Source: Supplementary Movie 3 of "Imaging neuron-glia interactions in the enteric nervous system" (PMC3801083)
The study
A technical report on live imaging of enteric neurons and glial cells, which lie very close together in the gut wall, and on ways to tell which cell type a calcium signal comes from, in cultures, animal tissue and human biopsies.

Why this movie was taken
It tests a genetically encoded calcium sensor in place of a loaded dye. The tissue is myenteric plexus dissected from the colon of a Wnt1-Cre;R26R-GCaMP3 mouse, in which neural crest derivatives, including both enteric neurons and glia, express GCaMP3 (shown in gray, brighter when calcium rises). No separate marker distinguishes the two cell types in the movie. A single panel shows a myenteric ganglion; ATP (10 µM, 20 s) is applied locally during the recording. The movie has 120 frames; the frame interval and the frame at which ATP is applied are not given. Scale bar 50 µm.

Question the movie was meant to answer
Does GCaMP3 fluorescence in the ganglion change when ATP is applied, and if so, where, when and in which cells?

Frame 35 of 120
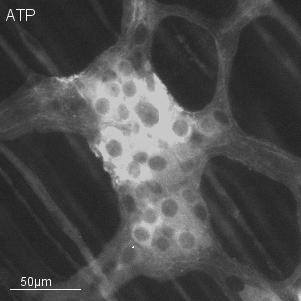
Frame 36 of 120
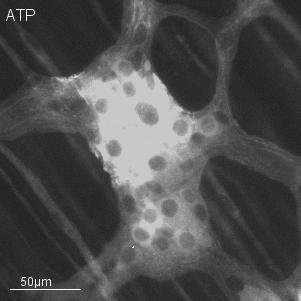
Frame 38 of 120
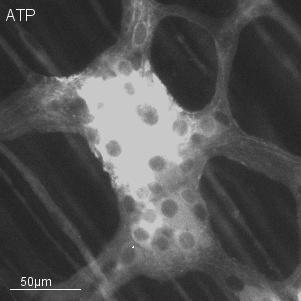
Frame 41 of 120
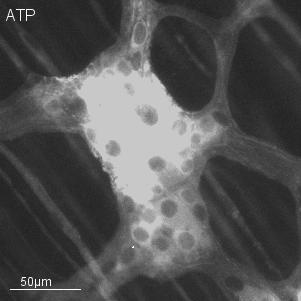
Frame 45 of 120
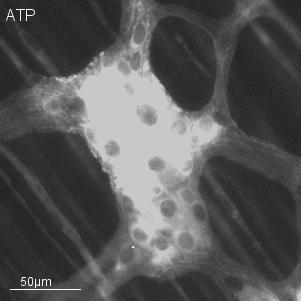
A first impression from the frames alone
Weakly responding fibre-like strips divide the ganglion into responding compartments. Seen: a horizontally streaked strip stays open at frame 35, fills by frame 36-38 and is among the first to reopen at 57-58. A diagonal band below the dark oval nucleus stays below clipping throughout, and the better-responding tissue stops along it. Inference: both strips could be axon tracts crossing the ganglion between connectives, where ATP raises calcium less than in the surrounding glia and cell bodies. They would explain why the response broke into an upper, a middle and a lower island. The notes mention each strip separately but not that together they map the islands. The opposite pattern under electrical stimulation, noted for the companion movie, would fit.

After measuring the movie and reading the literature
Nerve tracts not shown to divide ATP response
In one gut ganglion two stripes are indeed nerve-fibre bundles, but after allowing for display saturation and resting brightness they mostly respond to ATP at a level between their two sides, so they are not shown to split the response into islands.

The first reader proposed that two weakly responding fibre strips divide one ganglion's ATP response into islands. Stains, unclipped raw data, a second ATP application and the pipette position are all missing, so cause cannot be tested here.

Are the strips nerve tracts? Yes, 2 of 2. Movie 2 shows the same ganglion with a connective electrically stimulated (baseline correlation 0.989). Within one frame two fibrous bands light up at the two strips. The paper prints this as Fig. 5C.

Do the tracts respond less than both sides? Mostly not. The movie saturates near grey 200, so an open strip only shows pixels below a ceiling. I therefore timed how long each pixel stayed above a fractional change of 0.25, using only pixels where that level is measurable. Whole-tract medians are intermediate or tied in 2 of 2 strips: onset above, on and below is frame 34, 35, 35 for the upper and 37, 39, 43 for the lower; last frame is 60, 63, 65 and 65, 60, 58. Point by point, the tract is below both flanks at 8 of 95 upper points at frame 35 and 19 of 95 at frame 58, and at 13 of 60 lower points at frame 45. The lower tract is thus mainly a slope from stronger to weaker tissue. Moving the same lines elsewhere gives no exceptional trough.

Some measurements favour the first reader. The open upper strip is really visible in its left third. In two of three thirds the upper tract is weaker than its upper flank at frame 35, and one lower third is below both flanks at frame 45. The lower tract falls in the lowest 10-20% of shifted positions. Fig. 5D is dim between the upper cluster and the middle. Local weakening is not excluded.

Do the tracts map the islands? Poorly. Of seven bright patches at frame 58, two owe much to high resting brightness (fractional change 0.47 and 0.38), and three are cell-sized with large, slow changes (0.89-1.13). The response reaches the lower ganglion across the left of the diagonal by frames 35-36.

The first changes, at frame 32, are thin fibre-like lines in the connectives and bottom tract, but none lies on the two strips, so they do not bear on the claim.

The best account is ordinary: a saturated display, uneven resting expression and cells with different timing, over known tracts. The one-sided step at the lower tract is real, but distance from the ATP source or a cell-territory edge may explain it. The source paper shows both maps without comparing them as boundaries; I found no print report of tract-bounded ATP compartments, and these data do not establish one.

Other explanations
1. First reader: weak tracts as compartment borders, about 0.15. For: the open strip is visible, Fig. 5D is dim there, and tissue on the ATP-rich side of the lower tract responds earlier and longer. Against: tissue beyond the lower tract is later still (f43 v f39); both tracts are intermediate; the response crosses the lower tract on the left at f35-36.
2. Limited reach of locally applied ATP: about 0.45 for the lower step. For: onset generally runs from upper right downward. Against: onset is patchy; pipette position unknown.
3. Territories of individual glia or neurons: about 0.4. For: cell-sized patches and Sox10 nuclei in Fig. 5E. Against: no membrane marker.
4. Display ceiling and resting brightness alone: explains much of the upper strip and two of seven islands, not the lower step.
5. Motion or bleaching: rejected.

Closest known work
Nearest: PMC3801083 (source, opened): same ganglion, tract map and ATP map side by side; left over is only the quantitative comparison of the two, which is mostly negative. PMC12478476 (review, passages opened): stronger ADP response of colonic intraganglionic glia, P2Y1, different glial pools; no tract-bounded islands in the passages read. PMC5403822 (passages): P2Y1 agonist mainly activates glia; submucosal plexus. PMC6504831 (passages): same reporter mouse, tract stimulation, local drug; no tract compartments in the passages read. PMC4639702 (passages): Wnt1-GCaMP3 neurons and glia in intact colon; prolonged glial responses. Searches read only titles and openings otherwise.

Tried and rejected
Drift, bleaching, gain: none. Opposite pattern to electrical stimulation: not found; fine-scale rank correlation in the ganglion rises to +0.26 at f35, then is near zero or slightly negative (-0.05 at f45; -0.02 to -0.04 at f57-58). Clipping and shared anatomy affect it, so it is weak evidence. My first draft used the early fibres against weak tracts; withdrawn, since 0 of 115 early pixels lie on either strip, and the largest component does not follow the fine electrical ridge (41% of its pixels). My statement that the upper tract rises as much as its flanks is narrowed to 1 of 3 thirds. Amplitudes of clipped pixels are lower bounds.

